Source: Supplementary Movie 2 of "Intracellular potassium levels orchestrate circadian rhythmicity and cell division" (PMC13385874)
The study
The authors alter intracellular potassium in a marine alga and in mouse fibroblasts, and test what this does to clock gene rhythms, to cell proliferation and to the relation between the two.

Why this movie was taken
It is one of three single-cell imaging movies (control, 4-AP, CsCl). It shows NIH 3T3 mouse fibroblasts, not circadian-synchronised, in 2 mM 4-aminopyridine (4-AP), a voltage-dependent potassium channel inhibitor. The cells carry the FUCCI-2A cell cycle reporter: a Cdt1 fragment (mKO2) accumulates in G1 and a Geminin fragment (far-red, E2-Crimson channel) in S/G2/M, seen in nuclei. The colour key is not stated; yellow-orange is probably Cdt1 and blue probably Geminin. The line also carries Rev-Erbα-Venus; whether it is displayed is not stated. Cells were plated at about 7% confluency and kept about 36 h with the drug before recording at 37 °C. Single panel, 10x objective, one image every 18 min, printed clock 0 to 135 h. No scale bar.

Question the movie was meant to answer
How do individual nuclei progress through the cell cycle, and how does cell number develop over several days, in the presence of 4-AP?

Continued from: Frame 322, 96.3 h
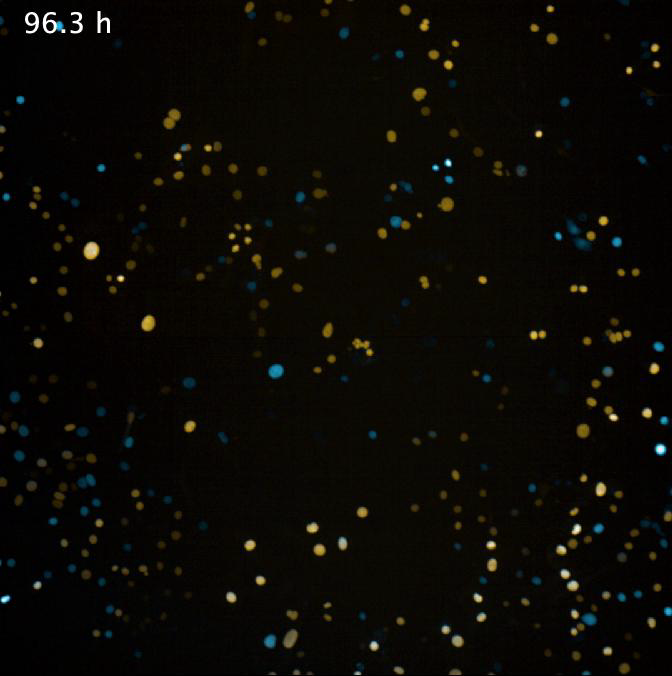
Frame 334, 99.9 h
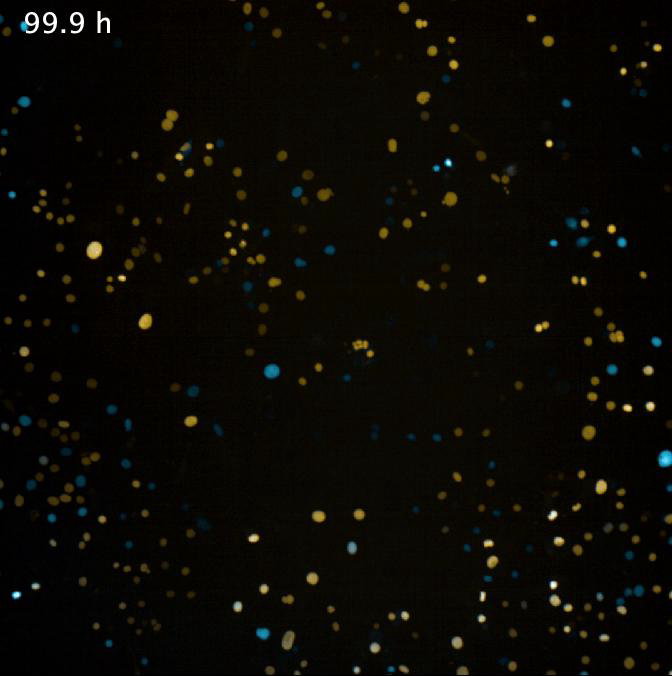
The fibroblasts again run both cell cycle switches quickly in 4-AP, while one nucleus slips back instead of dividing. At lower right, beside the very bright nuclei, a compact Geminin-positive nucleus fades from about 97.5 h to a dim mixed state over roughly 2 h, staying single. It is another candidate for G2 exit without mitosis, probably through early APC/C-Cdh1 activity; a firm Cdt1 rise would strengthen this.

Above that cluster, a normal mitosis contrasts: Geminin spreads at 96.9 h, splits faintly by 97.5 h and is gone by 98.1 h. The brightest Geminin nucleus at the right edge broadens only at 99.9 h, probably on nuclear envelope breakdown.

G1/S is brisk too. Two neighbours right of bottom centre exchange Cdt1 for Geminin by about 97.5 h, and two mixed nuclei left of centre become clearly Geminin-positive. The mixed chain nucleus also finishes this shift.

Death continues alongside. Near centre, a large Cdt1-positive nucleus condenses at 98.1 h while faint signal spreads from it, and it is gone by 98.7 h. Most very bright lower-right nuclei stay in G1, some more condensed. The large left pair stays Cdt1-positive after about 86 h.

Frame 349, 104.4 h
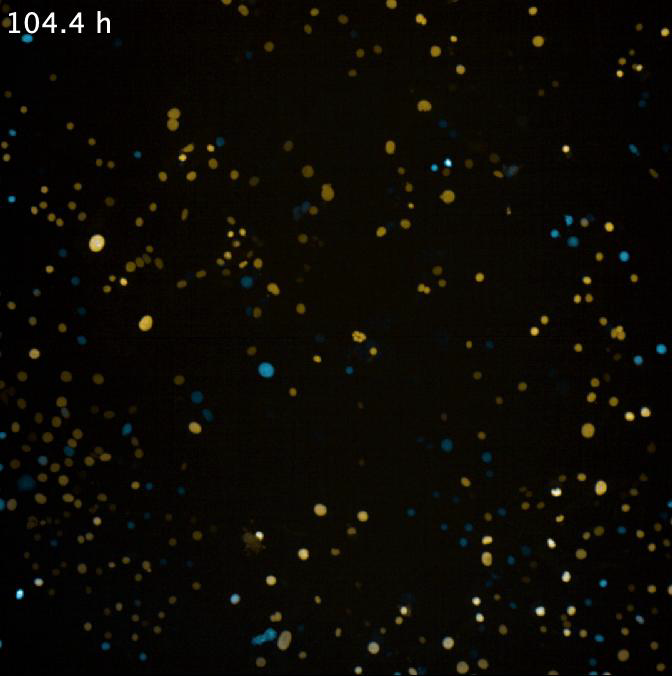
The cycling fraction goes on dividing in 4-AP, while another cell skips mitosis and a stressed one starts to die. The brightest right-edge Geminin nucleus, broadened at 99.9 h, passes through a branched figure at 101.1 h and resolves into two signals that fade by about 104 h, confirming mitosis. In the right-hand chain, another spreads by 100.8 h and is nearly gone by 102.0 h. Left of top centre, a large Geminin-positive nucleus gives two faint signals by 104.4 h. A mixed chain nucleus clears Cdt1 over about 3 to 4 h, a slower G1/S.

At lower right, the nucleus that was losing Geminin becomes plainly Cdt1-positive by about 102 h, single and large, so it too probably left G2 without mitosis.

Near the bottom, a large Geminin-positive nucleus rounds at about 103 h and stretches into a two-lobed body by 104.4 h, as in anaphase. Nearby, a bright, indented, mainly Cdt1-positive nucleus condenses from 102.9 h while Cdt1 spreads into a ragged halo. Nuclear rupture during cell death is likely, though 4-AP need not be the cause.

The large left pair remains Cdt1-positive after about 90 h.

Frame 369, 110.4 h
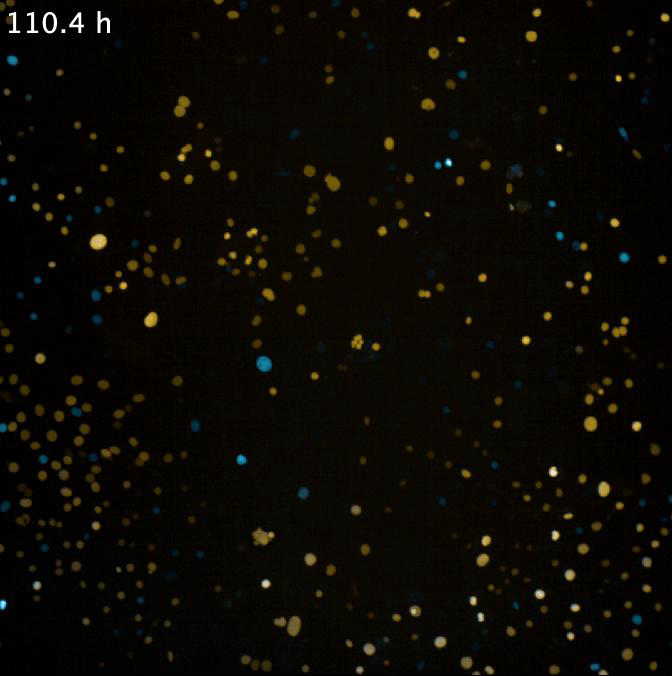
Many cycling fibroblasts leave mitosis in 4-AP, so fewer nuclei are Geminin-positive and small, dim Cdt1-positive newborns increase, especially in the lower-right quadrant. At the right edge, Geminin broadens at 106.5 h, spreads irregularly by 107.4 h and is gone by 108.3 h. Another lower-right nucleus broadens at 108.3 h, then loses signal. This G1 shift fits a burst of divisions, though crowding might also slow S entry in the dense left colony.

The cell seen dividing at the bottom has two faint Geminin signals at 105.3 h, and two dim Cdt1-positive nuclei lie there from about 107 h, so it completed mitosis. A large nucleus nearby passes from Cdt1 through mixed signal to Geminin, then broadens at 108.9 h.

Dying cells accumulate. The ruptured nucleus near the bottom has gathered into a lobed Cdt1 body with a bright core, as in a dying cell. Right of centre in the upper field, a large, round, budded Cdt1-positive nucleus vanishes within about 18 min at 104.7 h, and another cell's Cdt1 spills into a swollen body at 105.9 h and fades at 108.3 h, consistent with nuclear rupture followed by membrane failure.

The large left pair stays Cdt1-positive after about 96 h.

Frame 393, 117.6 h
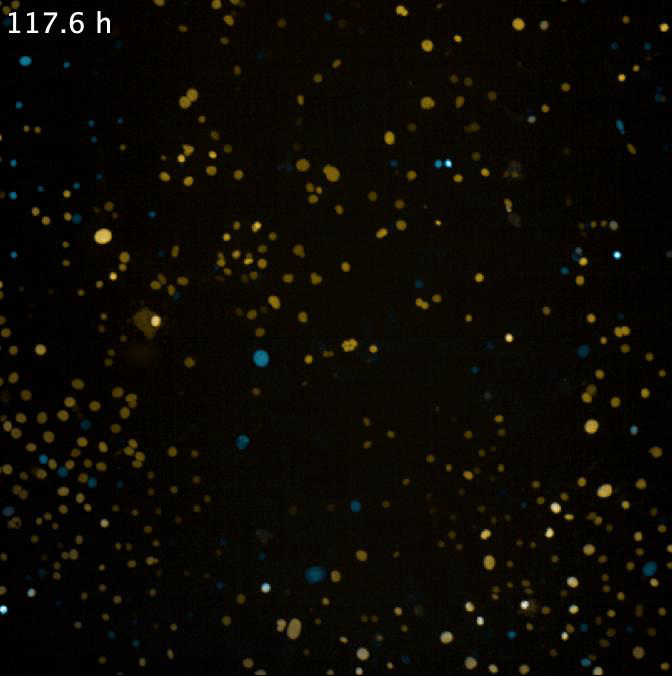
More fibroblasts die in 4-AP, while the cycling fraction continues. The lobed Cdt1 body near the bottom faded to a faint remnant between 112.2 and 112.5 h, completing the death that began near 103 h. A round Cdt1-positive body at the bottom, right of centre, was lost just as abruptly at 116.4 h, as expected if the cell membrane gives way. The lower nucleus of the large left pair, Cdt1-positive for over 100 h, condensed by about 117 h as Cdt1 spread into a ragged halo. Nuclear rupture during death is likely, but late abnormal mitosis remains possible; its partner is unchanged. A very bright lower-right nucleus develops a similar halo from about 116.7 h, so some cells in this bright, undivided class are dying.

Below centre, a large Geminin-positive nucleus broadened at about 114.0 h and lost its signal by 115.2 h, a prompt mitosis. Several mixed nuclei shifted to Geminin, including one at lower centre within about 2 h and a large one near the bottom, so G1/S still proceeds. The dense left colony stays mainly Cdt1-positive, consistent with slower S entry through crowding.

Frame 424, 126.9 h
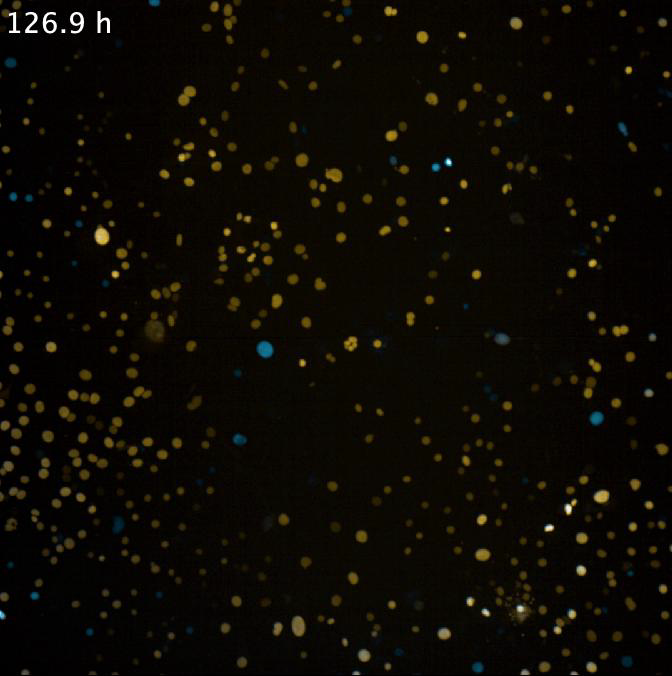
Death now looks clear for two more fibroblasts in 4-AP, while a cell that skipped mitosis returns to the cycle. The ruptured lower nucleus of the large left pair lost its bright core by about 122 h and faded to a diffuse remnant without daughters, which makes late mitosis unlikely. Its partner remains Cdt1-positive about 114 h after birth. At lower right, the haloed nucleus broke up into scattered small bodies around a bright core, as expected of apoptotic fragmentation. Two very bright neighbours have condensed further but remain intact.

In the right-hand chain, the large nucleus that left G2 undivided at 85 to 88 h re-enters S after about 30 h in G1: it shrinks and becomes mixed by 119-120 h and is mainly Geminin-positive by about 126 h. If it is tetraploid, it is now replicating a doubled genome, so skipping mitosis here did not enforce lasting arrest.

Two large lower Geminin signals disappeared by about 119 h, probably at mitotic exit. Dim Cdt1-positive nuclei have also replaced many Geminin-positive ones along the left side. With few Geminin-positive nuclei left, the population is mostly in G1, through recent division and perhaps crowding.

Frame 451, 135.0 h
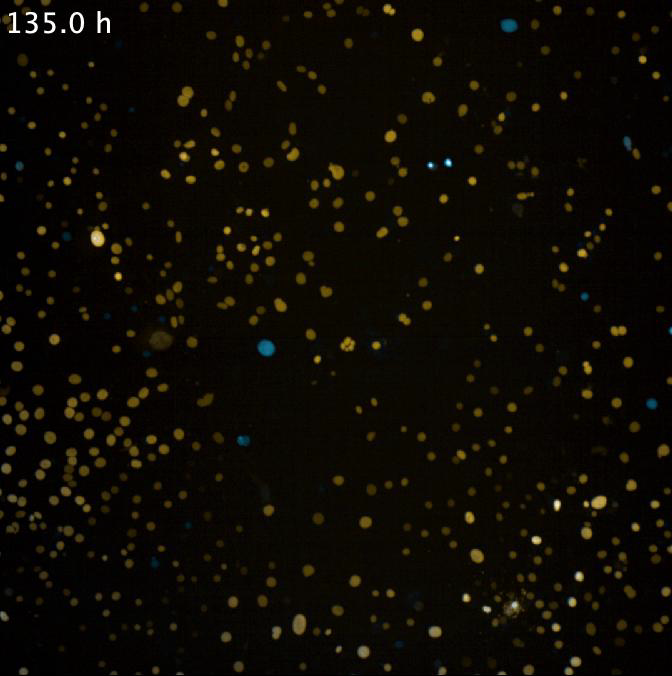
The population ends mostly in G1 in 4-AP, but a few fibroblasts still pass both cell cycle switches. In the right-hand chain, the nucleus that skipped its previous mitosis now divides: it broadens at about 130.5 h, holds that state for over an hour, becomes a branched figure at 132.0 h and leaves three weak Geminin signals at 132.3 h, then three dim Cdt1-positive spots. A multipolar mitosis is likely, as extra centrosomes would cause in a tetraploid cell. Above it, a mixed nucleus clears Cdt1 over about 3 to 4 h, as does a larger one at the top edge.

Other cells fail. Right of top centre, one compact Geminin-positive body has stayed bright and fixed in place, probably a dead remnant, and its neighbour shrinks to a similar point by about 133.5 h without dividing, so pyknotic death is likelier than mitosis. Near the top, a fragmented Cdt1-positive body vanishes at 130.8 h. The large-left-pair survivor stays Cdt1-positive about 122 h after birth. Among the bright lower-right nuclei, one from the binucleate mitosis has remained in G1 for nearly 130 h.

Cell number therefore rose about sixfold over 135 h through a cycling fraction, alongside long arrest, skipped mitoses and repeated death. Local crowding, depleted medium or long drug exposure may explain the late G1 bias.

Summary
NIH 3T3 cells pass two proteolytic switches: SCF-Skp2 removes the Cdt1 reporter at S entry, and APC/C removes Geminin from late mitosis. In 4-AP, both switches work repeatedly. Lineages followed from 0 to 17 h ran through G1, S/G2/M, division and G1 again, which supports the probable marker assignment. Prompt cells crossed G1/S in about 2 to 4 h, and many lost Geminin within about an hour at mitosis.

The population is uneven. One nucleus needed over 25 h for S/G2/M. Two large sisters born at about 13 h stayed in G1 for over 100 h; one ruptured near 117 h, the other was still in G1 at the end. A nucleus from a binucleate cell's mitosis stayed in G1 from about 7 to 135 h. At least four nuclei left G2 undivided (near 63-70, 85-88, 90-94 and 98-102 h). Nuclei were lost by apparent death from 20 h onward, roughly twenty in all, though some may have detached. Divisions outweighed losses.

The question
Nuclei still progress and divide in 4-AP, but slowly and unevenly. Visible nuclei rose about sixfold, from about 75 at 0 h to about 230 at 68.1 h and nearly 500 at 135.0 h. These counts are approximate, because dark early G1 cells are missed. The apparent doubling time was about 45 h over the first 72 h and about 60 h later. The control movie, which starts denser, doubled in about 18 h over its first 36 h. In both movies about a third of nuclei were Geminin-positive during early growth, so 4-AP appears to lengthen the whole cycle, and add losses, rather than pile cells up in G1. That differs from myeloma cells, where 2 mM 4-AP raised the G0/G1 share (PMC4068034). In 4-AP the Geminin-positive share later fell from about 30% at 90 h to a few per cent at 135 h. The control still had about a third Geminin-positive at a similar nuclear number, so field-wide crowding alone does not explain this; local crowding, spent medium or long exposure may. This compares one movie per condition. Large sisters held in G1 for over 100 h also occur in the control, so they are not specific to 4-AP. Skipped mitoses and deaths were not scored there. Without synchronisation or an identified Venus signal, the clock cannot be judged.

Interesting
1. One chain nucleus shows a whole detour. It entered S at 57 to 60 h, held Geminin for about 25 h, swapped it for Cdt1 without dividing at 85 to 88 h, spent about 30 h in G1, re-entered S by 126 h and divided at 132 h into what look like three parts. This suggests early APC/C-Cdh1 activity, a tetraploid G1, then multipolar mitosis. I am confident of the sequence, less of ploidy and pole number. DNA content, p21 and centrosome imaging would test it. One very large nucleus left of centre, by contrast, held Geminin from about 70 to 135 h, fitting G2 arrest or endoreplication.

2. A central cell entered mitosis at 35.7 h, showed no clean split, and by about 42 h carried the cluster of Cdt1-positive lobes that lasts to 135 h. Failed chromosome segregation is likely. DNA, lamin and p53 staining would test it.

3. Some nuclei spill their reporters into the cell without mitosis. One small Cdt1-positive nucleus did so at 71, 84, 86 and 91 h and recovered each time, fitting envelope rupture and resealing; two other leaky cells later collapsed. A nuclear import reporter would test this. The very bright nuclei that look mixed are probably mostly Cdt1-positive cells: in the control too, very bright Cdt1 signal registers in the Geminin display, most strongly low in the field.

